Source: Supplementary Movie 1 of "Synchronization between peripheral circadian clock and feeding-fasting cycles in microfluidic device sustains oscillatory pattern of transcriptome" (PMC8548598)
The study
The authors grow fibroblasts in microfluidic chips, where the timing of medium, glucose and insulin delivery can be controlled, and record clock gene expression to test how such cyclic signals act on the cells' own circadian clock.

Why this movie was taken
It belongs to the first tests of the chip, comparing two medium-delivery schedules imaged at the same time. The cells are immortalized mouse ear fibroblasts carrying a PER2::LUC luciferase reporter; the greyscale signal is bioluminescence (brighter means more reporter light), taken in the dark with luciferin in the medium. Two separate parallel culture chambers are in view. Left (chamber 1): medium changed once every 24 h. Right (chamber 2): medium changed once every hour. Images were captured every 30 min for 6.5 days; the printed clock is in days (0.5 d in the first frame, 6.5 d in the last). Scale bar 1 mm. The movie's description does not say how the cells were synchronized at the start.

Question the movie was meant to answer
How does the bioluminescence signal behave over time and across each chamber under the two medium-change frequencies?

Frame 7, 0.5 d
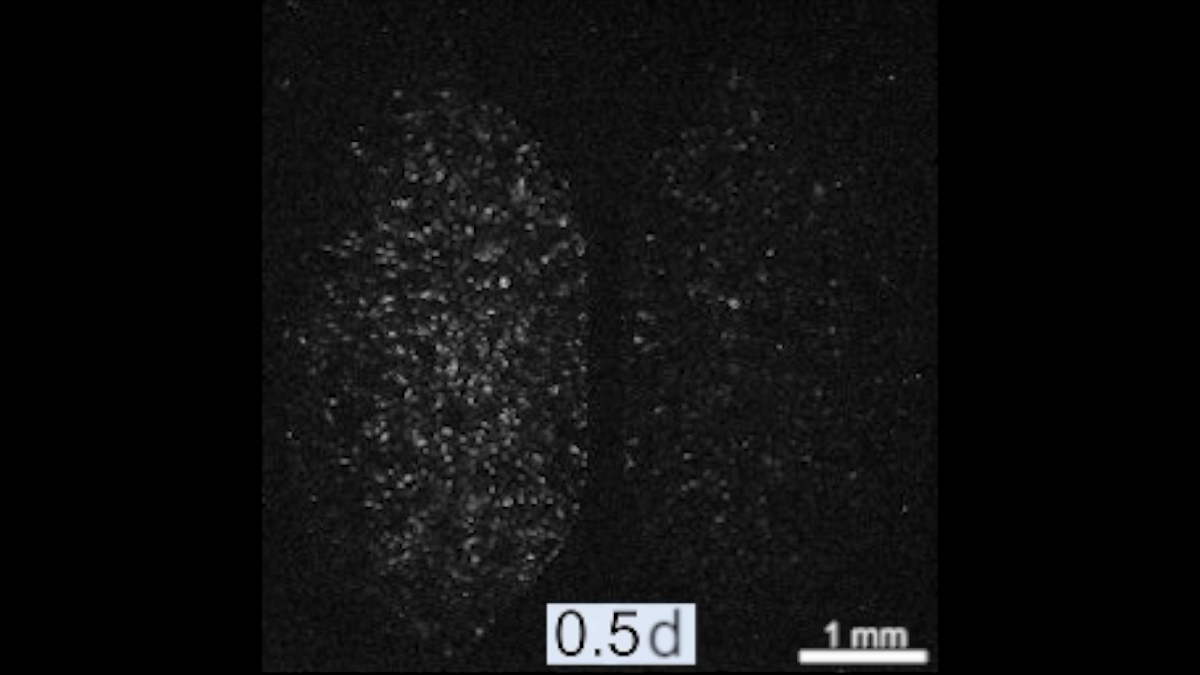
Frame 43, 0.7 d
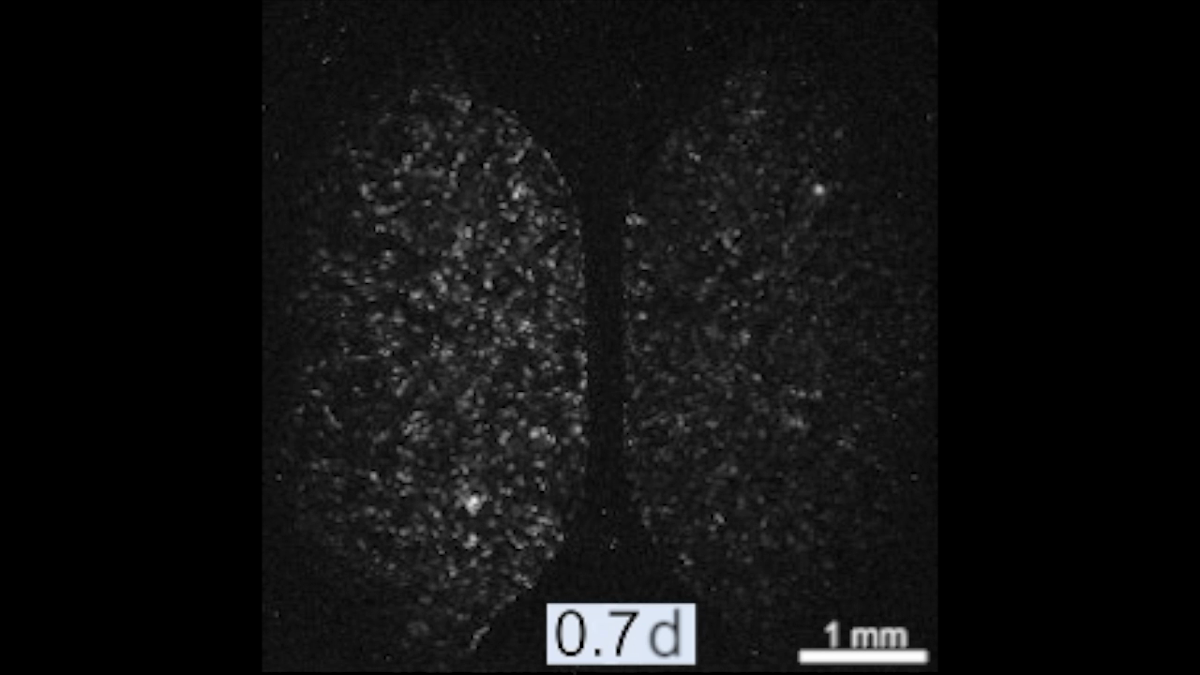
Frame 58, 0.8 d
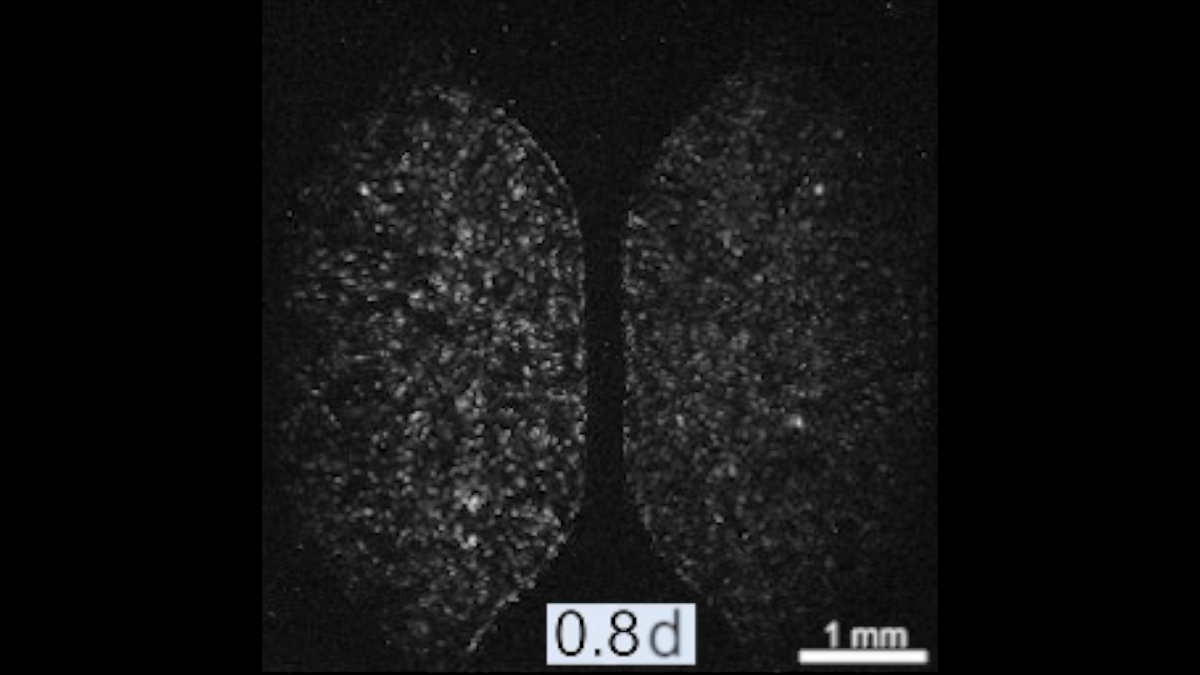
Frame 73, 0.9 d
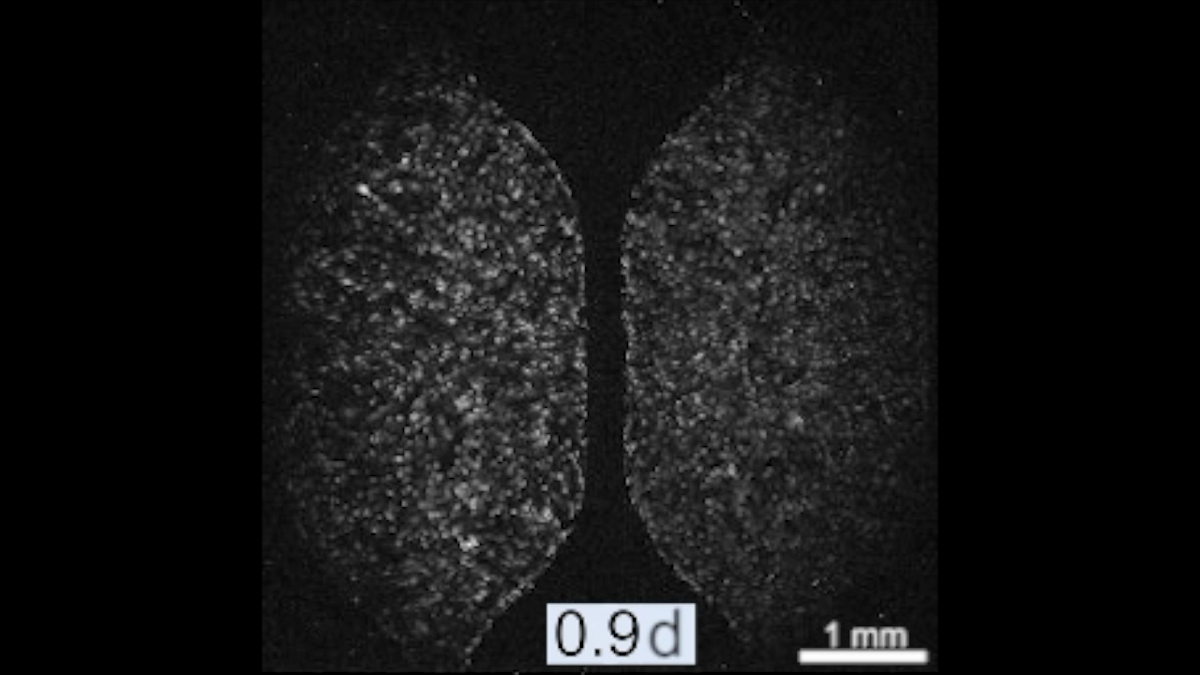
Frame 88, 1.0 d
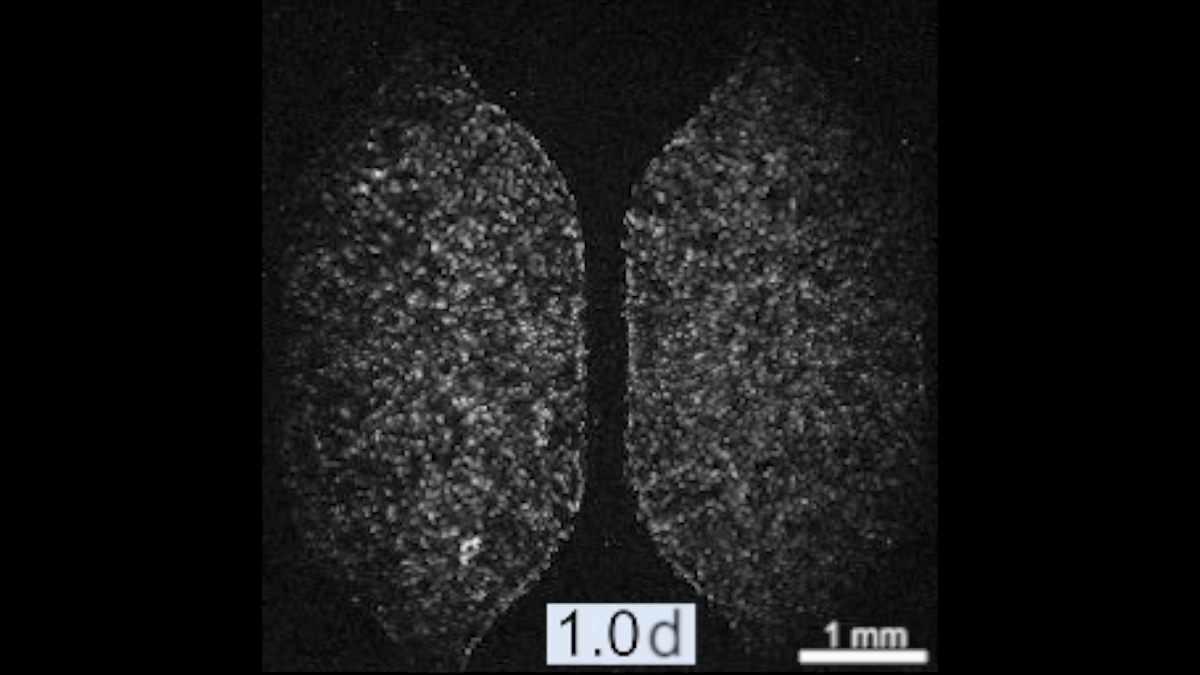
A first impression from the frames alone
One stationary bright cell or cluster seems to keep a roughly 24 h rhythm for six days while its population runs near 22 h, drifting from close to in phase to nearly antiphase. Frames: a compact bright spot lies at essentially the same place at 0.5, 1.1-1.2, 2.2-2.5, 3.4-3.6, 4.1-4.4, 5.0-5.5 and 6.0-6.5 d, and is weak or absent near 0.7-1.0, 1.7-2.0, 2.7-2.9, 3.7-3.8, 4.6 and 5.6-5.8 d. The notes treat some of these appearances as separate spots. Its bright episodes are about a day apart, while the population's lows are about 22 h apart, so it first trails the chamber peak by a few hours and ends flaring at the chamber low (6.2 d). Inference: either one long-lived, non-migrating, non-dividing cell or tight cluster has a longer period than its neighbours, or this site follows the daily medium while the majority does not. Either is a local test of whether neighbours couple, and here they seem not to. Alternative: a fixed lens-like defect or focus feature magnifies whichever cell lies beneath it.

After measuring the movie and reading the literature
One bright cell drifts out of step
One bright cell, or tight clump, keeps its own roughly 24-hour rhythm while its neighbours cycle about every 22.5 hours, so it ends opposite to them, as expected when fibroblast clocks run independently.

First, what was not tested. There is one spot, one movie and one chamber per schedule. No nuclear marker tells a cell from a clump, no renewal log is available, and coupling was not perturbed. The cause below is inference.

The bright spot is real. It is the most prominent persistent site of 346 in the left chamber, never saturates, and stays within a few pixels while brightening and dimming once a day. Six peaks and six troughs give 24.4+/-0.5 and 23.8+/-0.2 h, against 22.6 and 22.4 h in the surrounding ring. It trails the ring by about 3 h at 1.1 d and 11-12 h after 4.3 d, and its correlation with the ring goes from +0.32 to -0.91. Against a steady clock: single cycles span 20.6-27.8 h, the lag does not grow evenly, a cosine fit differs between halves, and the 0.5 d flash is out of sequence.

A chip defect is unlikely, since the spot moves opposite to the wall, changes shape and does not share local phase.

It is not exceptional. Its period is at the 74th percentile of 156 regular left sites. In-phase-to-antiphase drift occurs in 28 of 346 left sites (9 of 156 regular) and 10 of 333 right; most sites do not do it. Single cells of this line have periods of 24.38+/-1.20 h and oscillate independently (PMC7289596). The simplest reading is a long-lived bright cell or clump on the slow side of a known spread. Absence of coupling is not shown: nearest left sites are marginally more alike than chance on two of three days tested.

It probably does not follow a daily medium change, because the left chamber appears to be the hourly one. An hourly flicker is present in 54 of 54 left blocks and exceeds the same threshold in 1 of 45 right blocks; planting it in the right trace was detected. Left runs at about 22.5 h and loses synchrony, right at 23.7-23.9 h and keeps it, matching the paper's hourly and daily conditions respectively. Fig. 1c shows the chambers on opposite sides from the movie. The description is therefore probably swapped or mirrored. Weak points are a faint right-chamber trace and no visible daily step.

The paper reports regional desynchrony and traces no cell. The spot is a clear example of known biology; the mismatch of sides matters more to anyone reusing the movie.

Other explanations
1. The site follows a daily medium renewal; about 3%. FOR: period near 24 h; the movie description puts F=1/24 on the left. AGAINST: an hourly flicker (line at about 0.98 per h) stands above 5 times neighbouring power in 54 of 54 left blocks (minimum 13.7, median 39) and in 1 of 45 right blocks (maximum 5.3). Planting the left flicker into the right trace raises its ratio from 4.4 to 36.7, so the test can find it there. Fig. 1c shows the same rhythm with the sides reversed: its left chamber (Chamber 1) goes dark at 1.5 d, whereas in the movie the right one does. The paper's F=1/24 condition is synchronous, 23.7 h; F=1/h is 22.6 h and desynchronised; I measure about 22.5 h left, 23.7-23.9 h right. So the movie's sides are probably swapped or mirrored relative to the description (about 95%, inference). Limits: one chamber each way; the line is at 0.98, close to the image-rate limit; the right chamber has a weak trace of it (correlation 0.41 with the left, possibly scattered light); no clear daily step was found in either chamber; the hourly line is absent from the spot itself (0.94).
2. Different cells occupying the site in turn, or a clump whose members alternate; about 8%. FOR: 0.5 d flash, wander, two lobes at 4.7-5.2 d, noisy intervals. AGAINST: one continuous track from about 1.9 d.
3. Fixed lens or chip defect; about 3%. FOR: round and persistent. AGAINST: it would share local phase (late correlation -0.91), moves opposite to the wall and changes shape.
4. Compression, saturation or scaling; about 1%. No saturation; scaling cannot invert one site's phase.

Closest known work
Nearest: PMC7289596 (opened by passages; Li et al. 2020 eLife). Same: immortalized PER2::LUC ear fibroblasts, single cells with heterogeneous periods (83 cells, 24.38+/-1.20 h) oscillating independently. Differs: no chip, no scheduled flushing, no comparison of a cell with its neighbour ring in the passages read.
PMC3315561 (opened by passages; Leise et al. 2012): 80 primary fibroblasts over six weeks, 24.93+/-0.87 h, within-cell cycle variability 7.3%, no link of period or phase to distance. Differs: primary dispersed cells.
PMC8548598 (source, opened): region-level desynchrony only.
PMC5749732 (abstract in search only): raises possible peripheral coupling; a lead.
Welsh 2004 and Li 2020 PNAS are cited in the review file, not opened.
Left as new: only this one example in a flushed chamber, and the left/right mismatch between movie description and Fig. 1.

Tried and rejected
Unusual period: no, 74th percentile of 156 regular left sites. Unusual size: no, 8.6 against 8.2 px; an earlier impression of an oversized object was dropped. Unusual amplitude growth: no, ratio 1.17 at the 84th percentile. Single-cosine period: unstable between halves (25.2, 22.7 h), replaced by peak and trough regression. Daily medium steps: sought in both chambers, none separable from the circadian curve. Hourly flicker in the spot: not detected. Neighbour phase attraction: right chamber at or below the shuffled limit except day 1-2 (0.62 against 0.61), left marginal.

